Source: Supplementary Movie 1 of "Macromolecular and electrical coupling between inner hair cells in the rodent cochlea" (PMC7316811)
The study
The authors examine inner hair cells, the primary receptors for hearing, in mice and Mongolian gerbils. They combine whole-cell patch-clamp recording, loading of fluorescent tracers of different sizes, calcium imaging and 3D electron microscopy to ask how independent these cells are of each other.

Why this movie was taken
It is part of the basic tracer-loading experiments. One inner hair cell is patched and filled through the pipette with a TAMRA-labelled peptide (about 4.4 kDa; 10 µM in the methods). The peptide binds RIBEYE, a component of presynaptic ribbons, and also CtBP2 in the nucleus; brighter signal means more peptide. The image is a single greyscale fluorescence panel. The printed clock runs from 1 s to 119 s over 60 frames, so about 2 s apart. Scale bar 5 µm. The preparation is probably an excised mouse organ of Corti at room temperature; the exact age, strain and cochlear position are not stated for this movie.

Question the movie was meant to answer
Where does the peptide go, and how quickly, after loading begins in one cell?

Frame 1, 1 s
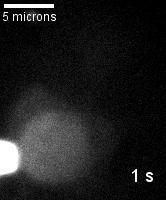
An inner hair cell turns sound-driven bending of its hair bundle into a graded receptor potential. At its base, calcium entry then triggers glutamate release onto auditory nerve fibres at active zones, each typically carrying a ribbon built largely of RIBEYE. These cells are classically regarded as separate receptors, each with its own afferents. The patch pipette, saturated with peptide at the edge of the field, opens into one such cell. The peptide, used elsewhere in dimeric form to mark ribbons in these cells (PMC5673845), should diffuse through the cytosol and be held where it meets RIBEYE or nuclear CtBP2. At about 4.4 kDa it is well above the roughly 1 kDa limit usual for connexin channels (PMC8437093), so its spread tests whether any larger route leads out of the cell.

Loading began before this first frame. Peptide already fills the patched cell: a rounded core about 6.8 µm across, roughly three times brighter than the glow along its far side, is probably the nucleus holding peptide on CtBP2, and the flanking glow is the cell's cytosol, which already ends at an edge on the side away from the pipette. No ribbon-like spots are seen. Beyond that edge a second profile is only just above background; one frame cannot tell early transfer from haze or autofluorescence.

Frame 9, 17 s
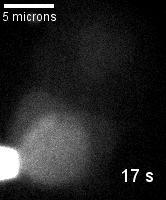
The patched inner hair cell goes on filling, and peptide signal now also rises in a second, separate profile. The patched cell's probable nucleus gains about a quarter in these 16 s and its cytosol rises too. A peptide this small should cross 7 µm of cytosol in well under a few seconds, so passage through the pipette tip and binding in the nucleus, rather than diffusion inside the cell, probably set the pace. No ribbon is seen.

About 10 µm away, a rounded glow that was barely detectable at 1 s more than doubles, reaching about a quarter of the patched cell's nuclear signal, with a dimmer zone between them. That spacing suits the nucleus of a neighbouring inner hair cell. The patched cell's cytosol ends at an edge before this zone, so the second profile is not simply more of the same cell. Steady autofluorescence would not rise this way, and simple blur from the patched cell should fade with distance. Peptide is therefore probably passing between cells, although uptake of leaked peptide remains possible.

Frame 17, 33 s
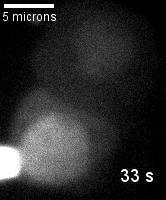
Peptide keeps entering the patched inner hair cell while the second profile, about 11 µm away, also gains signal steadily, with no sudden step in either. The second profile now resembles the patched cell: a rounded core about 6 µm across, probably a nucleus, with fainter glow around it. This strengthens the case for a neighbouring inner hair cell filling from the first. Faint glow in the open space around the cells fades over this half-minute while the neighbour brightens, which argues against a growing extracellular spill, although earlier local uptake is not excluded.

The neighbour's core has reached about 40% of the patched cell's and its cytosol about half, with a step where the two cytosols meet. A restrictive junction would produce such a step, but the route cannot be seen. A nucleus brighter than its cytosol in both cells fits CtBP2 retaining peptide that enters through nuclear pores; thicker or less crowded contents could add to it. No ribbon-like spots are resolved.

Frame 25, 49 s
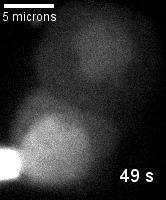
Both inner hair cells keep accumulating peptide, and the second now plainly shows the same layout as the first: a brighter core about 6 µm across, set off-centre in a dimmer body with a discernible outer margin. This strengthens the reading of the cores as nuclei and the surrounding glow as cytosol. Peptide binding to CtBP2 could explain the nuclear excess, although cytoplasm crowded with organelles also leaves less room for dye.

Peptide in the neighbour has therefore probably reached its cytosol and nucleus. Endocytosed leakage would more likely remain in vesicular spots, so a direct cytoplasmic route from the patched cell becomes more likely. The two cytosols meet at a step in brightness, the probable cell border, but no connection is resolved there.

The neighbour's nucleus reaches about half the patched cell's signal and its cytosol slightly more, so the two have not equilibrated by 49 s. A faint spot appears beside the neighbour's nucleus at about 45–47 s and is lost by 51 s; it is too brief to identify, and no persistent ribbon-like spot has appeared.

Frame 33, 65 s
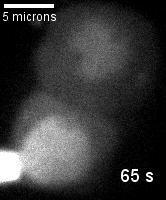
The second inner hair cell keeps taking up peptide, and its cytosol is now bright enough to show most of its rounded outline. Its nucleus gains more than a quarter in these 16 s, against under a tenth for the patched cell's, which fills more slowly than at first but shows no plateau. The cytosols are closer than the nuclei: the neighbour's is now about two-thirds as bright as the patched cell's. The gap closes over tens of seconds, as expected for exchange through a restricted route.

A small spot emerges in the neighbour about 1 µm inside its edge, on the side away from the pipette, at about 57 s. It is clearest from 59 to 63 s, shifts by up to about 1 µm, and is nearly gone by 65 s. A synaptic ribbon is a candidate, because peptide reaching the cytosol would bind RIBEYE at basolateral active zones. Loss of bound label so quickly is unlikely, but the ribbon could have passed through focus; the neighbour's nuclear profile also becomes notched on two sides, suggesting a changing optical section. A moving vesicle or a loose fluorescent particle remains possible. The patched cell still shows no distinct ribbon-like spot.

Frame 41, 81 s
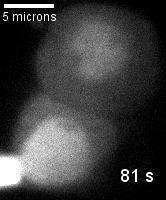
Peptide continues to enter the neighbouring inner hair cell, whose cytosol now shows a nearly complete rounded outline around its brighter nucleus. The patched cell also goes on filling at about the same rate as in the previous 16 s, so pipette supply still exceeds what it loses to its neighbour. Where the two cytosols meet, a thin dimmer line now separates them: the patched cell's cytosol ends in a curved edge and the neighbour's begins beyond it at nearly three-quarters of its brightness. A line there fits two plasma membranes side by side, and the remaining step suggests that crossing between the cells limits the transfer, although no connection is seen. The pipette tip shifts by about 0.6 µm without visible loss of signal from the cell.

The spot in the neighbour had not been lost at 65 s: it returns at 67 s, lies about 0.7 µm away at 73–75 s, jumps about 1.2 µm inward toward the nucleus at 77 s, then fades. Repeated reappearance suggests labelled material moving through focus. A ribbon remains possible, but this wandering already suits a vesicle or particle.

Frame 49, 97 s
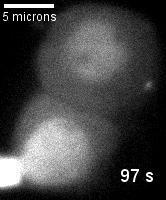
Both inner hair cells go on gaining peptide, the neighbour's nucleus by about 12% and the patched cell's by about 7% in these 16 s. The patched cell stays brighter and its cytosol still ends at a visible edge against the neighbour's, which is now nearly four-fifths as bright. The two have therefore almost, but not fully, equilibrated in the cytosol after more than 90 s, while the nuclei differ more. This fits transfer through a restricted connection, though none is resolved.

One notch in the neighbour's nucleus gradually becomes a dim patch about 1 µm wide, almost enclosed by labelled nucleoplasm from about 87 s, while a second stays open at the opposite margin. The patch may be a nucleolus with little CtBP2 to bind peptide, or a fold of the nuclear envelope. The nucleus is probably being sectioned at a slightly different level rather than reshaping.

The spot is back by 95 s, now closer to the neighbour's far edge, elongated, then rounder and about 0.4 µm away at 97 s. A ribbon moving through focus remains possible, especially as the section is changing, but this mobility still allows a vesicle or particle. The patched cell shows no comparable spot.

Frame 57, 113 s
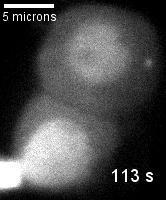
Peptide continues to build up in both inner hair cells at about the same absolute rate in their nuclei, so the neighbour gains proportionally more and the ratio between them narrows slightly. The patched cell's cytosol still ends at an edge against its neighbour's, now about 80% as bright, and the two remain unequal at 113 s, as expected while the pipette keeps feeding one side of a restricted connection. The dim patch in the neighbour's nucleus persists, which suits a nucleolus or envelope fold.

The spot in the neighbour now stays visible long enough to follow. It leaves the cell margin after 99 s, moves more than 1.5 µm inward toward the nucleus by 105 s, then returns toward the margin by 113 s, about 2 µm from where it was at 97 s. The nucleus and cell outline do not move with it. I had favoured a ribbon passing through focus, but an anchored ribbon would not wander this far. Its fastest steps, about 0.4 µm/s, also exceed the mean speeds of ribbon precursors in young inner hair cells, about 0.1 µm/s or less (PMC11042220), although sampling may differ. A labelled vesicle, diffusing or carried by motors, fits better; an unanchored ribbon or a particle above or below the cell remains possible.

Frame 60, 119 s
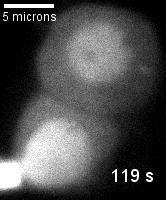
The two inner hair cells end the movie sharing peptide but still unequal: the neighbour's nucleus reaches about three-quarters of the patched cell's signal and its cytosol just over four-fifths, with little change over these last 6 s. A 4.4-kDa peptide should not pass ordinary gap junctions, so the likeliest route is a narrow cytoplasmic opening, perhaps fused membrane; the study's electron microscopy shows a putative fusion site between other inner hair cells. Continued pipette supply and binding inside the neighbour would help maintain the difference. No third labelled cell appears, but the field is too small to exclude wider sharing.

The dim patch in the neighbour's nucleus is now compact, surrounded by labelled nucleoplasm and brighter than the cytosol, which mildly favours a nucleolus; an envelope fold, blurred by label above and below, is not excluded.

The mobile spot fades after 113 s and moves inward, outward and inward again in steps of about 0.6–0.9 µm. This back-and-forth motion suits a loosely confined vesicle or unanchored ribbon better than steady motor transport. No anchored ribbon is identifiable in either cell. The plane runs through the nuclei, and in the study's z-stack of other coupled cells most ribbon-like spots lie on the membrane below nuclear level, so ribbons could be labelled out of view.

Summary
An inner hair cell turns hair-bundle deflection into a receptor potential and releases glutamate at ribbon synapses. Here the patch pipette supplies one such cell with peptide, which diffuses through cytosol and can be retained by nuclear CtBP2 or ribbon RIBEYE. At 1 s the patched cell already holds label in its cytosol and, about three times more strongly, in its probable nucleus, so loading predates the clock. Its nucleus then brightens throughout, about a third more slowly after 50 s, without a plateau. A neighbouring profile, barely detectable at 1 s, is clear by 17–33 s and by 49 s shows a brighter nucleus within dimmer cytosol. Relative to the patched cell, its nucleus rises from about 0.15 at 1 s to 0.5 at 49 s and 0.74 at 119 s, and its cytosol from about a quarter to just over four-fifths. An edge separates the two cytosols throughout and shrinks as they converge. This fits passage through a restricted cytoplasmic connection, which is not itself resolved. A small spot in the neighbour is followed on and off from 57 s, and wanders and fades without settling.

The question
The movie answers partly. Peptide fills the patched cell's cytosol and probable nucleus, and then those of a second, probably neighbouring inner hair cell. The 1, 33 and 65 s frames show this order, and 97 and 119 s show both cells filled but unequal. If brightness tracks peptide and exchange is a single step, the neighbour's cytosol follows the patched cell's with a time constant of roughly 40–50 s; whole-cell break-in time is unknown. Faint glow around the cells fades early while the neighbour fills, so uptake of leaked peptide is unlikely, but not excluded, and the route of transfer is not seen. Ribbon binding is not shown: no stationary ribbon-like spot is identifiable, but the plane runs through the nuclei, and in the study's z-stack of other coupled cells most such spots lie below that level. One field cannot reveal how many cells share peptide; that z-stack shows five.

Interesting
1. The neighbour's nucleus exceeds its cytosol about 1.7-fold and contains a dim patch at 97–119 s that began as a notch; a second notch stays open at the opposite margin. CtBP2 binding with an excluded nucleolus, or envelope folds, could explain them. I am fairly confident of the nucleus, whose size and off-centre position match the z-stack, and less so of the nucleolus. A scrambled TAMRA peptide and nucleolar staining, with z-stacks, would test them.

2. The spot in the neighbour moves over 1–2 µm, at up to about 0.6 µm/s, and repeatedly fades (clear at 97 s, faint at 119 s). That is faster than the mean speeds of ribbon precursors in young inner hair cells (PMC11042220), so a labelled vesicle is more likely than a ribbon, and a particle outside the cell remains possible; confidence is low. Fast 3D imaging with a membrane dye, RIBEYE-null cells and microtubule disruption would help separate these.

3. The cells stay unequal, with an edge between their cytosols from the start, as expected if the connection, rather than cytosolic diffusion, limits transfer. Yet the neighbour's cytosol rises about as fast as the patched cell's, so the connection passes peptide at a pace comparable with pipette loading. I am moderately confident, because binding and continued supply also maintain differences. Graded-size inert dextrans, paired recordings, gap-junction blockers and serial electron microscopy of the same pair would test pore size and route.

